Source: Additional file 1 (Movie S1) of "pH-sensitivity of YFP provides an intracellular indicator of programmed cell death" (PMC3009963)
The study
The authors develop a fluorescence-based way to follow programmed cell death in living plant cells, using transient expression in onion epidermis and stable transgenic Arabidopsis lines.

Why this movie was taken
It is a proof of principle in intact tissue, where differentiating xylem cells lie deep in the root; xylem differentiation ends in programmed cell death. It shows a root of a 5-day-old Arabidopsis (Ler) seedling. The caption says three adjacent cells are shown. Both reporters are driven by the xylem-specific IRX3 promoter, active when secondary cell wall deposition starts. Green: YFP::CesA7, a cellulose synthase subunit fused to YFP, described as marking cytoplasmic transport vesicles; YFP brightness is pH-sensitive. Red: mCherryER, marking the cortical endoplasmic reticulum, banded in these cells; mCherry is pH-insensitive. Single merged panel, widefield fluorescence, dual YFP/mCherry filter, 63x water objective. Frame interval, scale and root-tip direction are not given for the movie; no clock is printed.

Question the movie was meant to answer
How do the green and red signals in neighbouring differentiating xylem cells behave over time, and how do the cells compare?

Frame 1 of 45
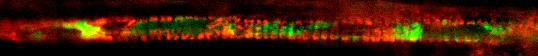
These cells form a file of differentiating xylem in the root, and all of them have probably begun making secondary wall, since the IRX3 promoter has switched on both reporters. In xylem generally, CesA7 works with CesA4 and CesA8 in cellulose synthase complexes, which are carried in vesicles to the plasma membrane beneath cortical microtubule bands, where they spin cellulose into thickenings. The cell then kills itself: the large acidic vacuole ruptures, releasing acid and hydrolases that clear the contents and leave a hollow water conduit.

The reporter pair probes that death. YFP::CesA7 should dim if its surroundings acidify, whereas mCherryER should survive the pH drop, so YFP loss with mCherry retained would fit acidification. It need not mean rupture: in dying Arabidopsis root cap cells, acidification comes before the vacuole collapses (PMC7615778). Loss of both would suggest degradation, bleaching or focal drift.

At the start the cells look alive and compartmented. YFP::CesA7 sits in dense patches, the brightest here called the enlarged patch, probably cytoplasm pooled around a nucleus or at a cell end. The long stretches between are dimmer, as expected where a large vacuole leaves only a thin cytoplasmic layer. The cells already differ: farther along the file the cortical ER forms regular bands, probably between wall thickenings, whereas in the cell with the enlarged patch it is smooth or netlike. That cell may be less advanced, or simply imaged at another depth.

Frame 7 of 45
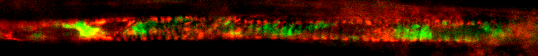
One cell is reorganising its interior while its neighbours stay nearly still. In the cell beside the enlarged patch, the broad, smooth zone of weak YFP::CesA7 shrinks progressively toward one end, where the signal gathers into a compact patch, about one and a half times brighter than at the start by frames 5 to 6. Mottled mCherryER-labelled material appears in the space it leaves, and the mixed cytoplasm at the other end also rearranges. Streaming of cytoplasm and CesA7-carrying compartments around a changing vacuole could produce this, probably driven by actomyosin as in other plant cells, though a shift in focal depth may contribute.

The ER bands along the flanks hold their positions, consistent with cortical ER being confined between wall thickenings while the deeper cytoplasm moves. Late in the interval, the dense YFP patch farther along the file also extends lengthwise, suggesting movement there too.

In the reorganising cell YFP::CesA7 is redistributed rather than lost, since its total falls by less than a tenth. The still middle stretch beyond it has lost about a fifth of its YFP, but also about a sixth of its mCherry. Such paired loss points to bleaching or focus, so there is no sign yet of cell-wide acidification.

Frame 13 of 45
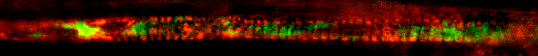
The cell at the far end of the file is now the active one: its dense pool of YFP::CesA7 travels along the cell, away from the enlarged patch, and loosens as it goes. The pool's sharp leading edge advances fastest from frames 7 to 9, then slows. By frames 10 to 13 it is less compact, with a darker gap inside and patchy, partly banded YFP behind it. That trail probably marks CesA7-carrying cytoplasm spread thinly between the wall thickenings, around vacuolar space.

A thick plug of cytoplasm carried by streaming, or displaced by a reshaping vacuole, could do this; the frames cannot separate the two. The flanking mCherryER bands stay in place, so the whole cell is not sliding.

The pool's peak dims, but YFP brightens ahead of it and the far cell's total falls only about a tenth, which fits spreading better than acid quenching. The cell that rearranged earlier and the middle stretch keep their layout, including the compact patch, yet each loses nearly a fifth of its YFP while mCherry falls less. That slow shared fade could be bleaching; no cell shows the abrupt YFP loss expected of vacuolar collapse.

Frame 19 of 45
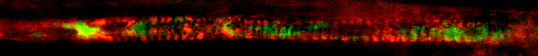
The file has entered a quiet phase of movement, with all the cells still compartmented. The far cell's travelling YFP::CesA7 pool has stopped: its dense part and the patchy YFP around it keep nearly the same places from frames 13 to 19. Whatever moved that cytoplasm, streaming or a reshaping vacuole, acted as a burst rather than a steady flow.

The one clear rearrangement is local and late. Where the mixed cytoplasm lies at the far end of the cell that rearranged first, probably near its boundary with the next cell, two short YFP-rich strands barely shift until frame 18. In frame 19 the lower one reaches toward the upper, and together they form an almost continuous curve around a dark space. This could be cytoplasm repositioned around a small vacuolar compartment. Nearby mCherryER bands hold still, arguing against a general focal shift.

Beneath this stillness the fade continues. The far cell, the middle stretch and the cell that rearranged first each lose about a fifth of their YFP, against a tenth or less of their mCherry. Because three places fade in step, a shared cause such as bleaching is more likely than one cell dying, and nothing here shows vacuolar rupture.

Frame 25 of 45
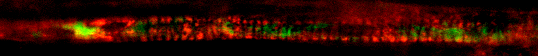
The cells hold their internal layout while YFP::CesA7 fades faster than before. In the far cell, the dense pool stays where it stopped and keeps its outline from frames 19 to 25, but its YFP weakens gradually, leaving a duller interior with brighter parts near its edge. The adjoining mCherryER bands stay bright. Unlike the dimming as the pool travelled, this comes with no obvious spreading or YFP gain nearby.

YFP falling while mCherry largely persists is the direction expected from acidification, but vacuolar rupture should strike one cell at a time and disrupt its layout. Here the far cell, the middle stretch and the cell that rearranged first all lose about a third of their YFP together, the compact patch slightly more. The enlarged patch looks much brighter, but its core is at the display's upper limit, which hides loss. A shared cause such as YFP bleaching is therefore the simplest reading; slow pH change or CesA7 turnover remains possible.

The curved strand around the dark space persists but is fainter by frame 25, so that rearrangement outlasted a momentary flicker. No cell has clearly collapsed.

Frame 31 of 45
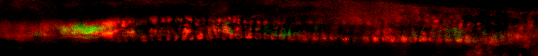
The cell with the enlarged patch is now the active one, and its cytoplasmic movement suggests it is alive. Between frames 25 and 29 its dense YFP::CesA7 patch stretches both ways along the cell axis into a spindle, while mCherryER-rich cytoplasm next to it advances into the dark, probably vacuolar, space ahead, largely closing it against the oblique boundary with the next cell. After a pause to frame 30, the spindle's opposite end creeps farther out in frame 31. The banded ER farther along holds still, so streaming or a reshaping vacuole fits better than a general focal shift.

The cells beyond keep their layout but lose about two-thirds to three-quarters of their remaining YFP. In the cell that rearranged first, the compact patch is almost gone, and the far cell's pool is reduced to faint mottling, yet mCherryER there falls only about a tenth to a sixth and the bands persist. That increasingly matches the pattern expected from acidification. Still, YFP bleaches readily and weak signal drops out of view sooner, and the loss is gradual and runs in parallel along the file, with no abrupt disruption marking vacuolar rupture in one cell.

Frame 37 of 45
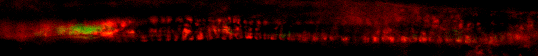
The cells are now clearly diverging: the cell with the enlarged patch loses only about a fifth of its YFP::CesA7, while the cells farther along the file lose two-thirds to four-fifths of the little that remained. The middle stretch's short YFP streaks shrink to a faint trace by frame 37, and the far cell's mottled pool becomes barely detectable. In both, mCherryER bands stay in place and drop by roughly a tenth to a sixth, so focal drift or wholesale ER breakdown cannot explain the YFP loss.

Selective YFP loss is what acidification would produce. The contrast between cells is not just one of starting brightness: over frames 32 to 36, equally bright spots keep about four-fifths of their YFP in the cell with the spindle but only about half to three-fifths elsewhere. Display saturation has also ended. That favours a real difference, with acidification, or faster CesA7 loss, further advanced in the neighbours. Uneven illumination or fresh CesA7 supply to the spindle could still contribute, and the neighbours fade together and gradually, with no visible rupture.

The spindle's end edges out once more around frame 32 and then holds, so the cytoplasmic movement has largely stopped.

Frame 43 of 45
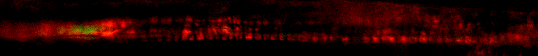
The cell with the enlarged patch now loses YFP::CesA7 faster, about a third between frames 37 and 43, while its neighbours reach almost complete loss. Its spindle keeps its place and outline and dims with no sudden step, and the mCherryER-rich cytoplasm beside it stays bright. Farther along the file, the last YFP streaks of the middle stretch and the far cell's mottling sink to the limit of detection. The ER bands there hold their spacing but dim by about another sixth, as does mCherry-channel signal in the tissue outside the file, so this mCherry loss looks like general bleaching rather than ER dismantling.

YFP is therefore fading selectively in all the cells, but at different rates. Unequal starting levels do not account for that: spots equally bright at frame 32 still retain over half their YFP at frame 40 in the spindle's cell, against about a sixth to two-fifths elsewhere. Cytoplasmic acidification, further advanced in the neighbours, fits this, and CesA7 turnover or uneven illumination could contribute. Bleaching probably adds to the loss everywhere. The persistent cortical ER shows that its bulk clearance has not happened, and no cell shows a visible vacuolar rupture.

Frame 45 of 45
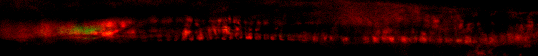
The cells hold their internal layout to the end, and only the last strong YFP::CesA7 signal keeps slipping. In the cell with the enlarged patch, the spindle loses about another sixth from frames 43 to 45 without moving, while the mCherryER-rich cytoplasm beside it stays bright. Its neighbours show almost no YFP, yet many of their ER bands persist between the probable wall thickenings, dimmer than at the start.

The movie therefore ends with the cells at different levels of YFP but sharing partly retained mCherry. That is the signature expected if acid reaches the cytoplasm before the ER is cleared, with the neighbours probably further along. However, no cell shows a sudden drop or visible vacuolar rupture. In dying root cap cells the ER lumen leaks within minutes of acidification and well before the vacuole collapses (PMC7615778), so the sharp bands suggest these cells have not reached that stage, if xylem follows the same order and the mCherry sits in the lumen. Bleaching must still be separated from quenching; YFP recovery after raising the pH would distinguish quenching from bleaching or CesA7 loss.

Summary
Differentiating xylem cells build secondary wall with cellulose synthases such as CesA7, then die. In xylem generally, vacuolar rupture leads to digestion of the contents, leaving a hollow conduit. YFP::CesA7 should dim on acidification, while mCherryER should persist until the ER is destroyed.

No clock is printed, so times are frame numbers. The cells moved their cytoplasm in bursts: beside the enlarged patch (the brightest YFP pool) in frames 1-7, in the far cell in frames 7-13, and in the cell with the enlarged patch in frames 25-32, its patch becoming a spindle. YFP faded from the start, faster after about frame 19. By frame 37 it had nearly gone elsewhere, and by 45 the spindle was also much dimmer.

The ER bands beyond the enlarged patch kept their places and outlasted YFP, but they dimmed throughout. By frame 45 mCherry there was down to about a third to a half of its starting level, with the middle stretch's upper flank nearly gone. Tissue outside the file dimmed similarly, so much of this is probably bleaching. No vacuolar rupture was visible.

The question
Partly answered. All the cells lose YFP::CesA7 while retaining at least part of their mCherryER, and they differ in rate. Everything beyond the enlarged patch fades nearly in step and is almost YFP-free by frame 37, whereas the cell with that patch is still evident at frame 45. The difference is not merely starting brightness, since equally bright spots fade faster in the neighbours after about frame 30. Frames 1, 25, 37 and 45 show this best. The pattern fits acidification further advanced in the neighbours, but their parallel fading does not show each cell dying on its own schedule. Bleaching almost certainly contributes; CesA7 turnover and uneven illumination could too. The caption counts three cells, but only the boundary next to the enlarged patch is clear, so the middle stretch may belong to a cell beside it.

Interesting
First, cytoplasm moves in bursts, in different cells at different times, before YFP is largely lost there. This could be streaming or vacuole remodelling ahead of death. The movement is fairly certain, its link to death a guess. A tonoplast marker, with and without actin inhibition, would test it.

Second, the cell that keeps YFP longest is also the one without regular ER bands. It may be less advanced in wall patterning and so later to die, though it could lie at another depth; confidence is low. Staining the wall thickenings and following cells of known position in the file would test it.

Third, YFP declines gradually while the neighbours' banded ER stays sharp. In dying root cap cells, acidification is followed within minutes by ER leakage, and vacuole collapse comes later (PMC7615778). Xylem cells might acidify slowly through a leaking tonoplast, or the fade might be largely bleaching; confidence is low. Confocal stacks with a ratiometric pH sensor, a tonoplast marker and constant-pH bleaching controls would separate these, and restoring neutral pH would test whether YFP was quenched.

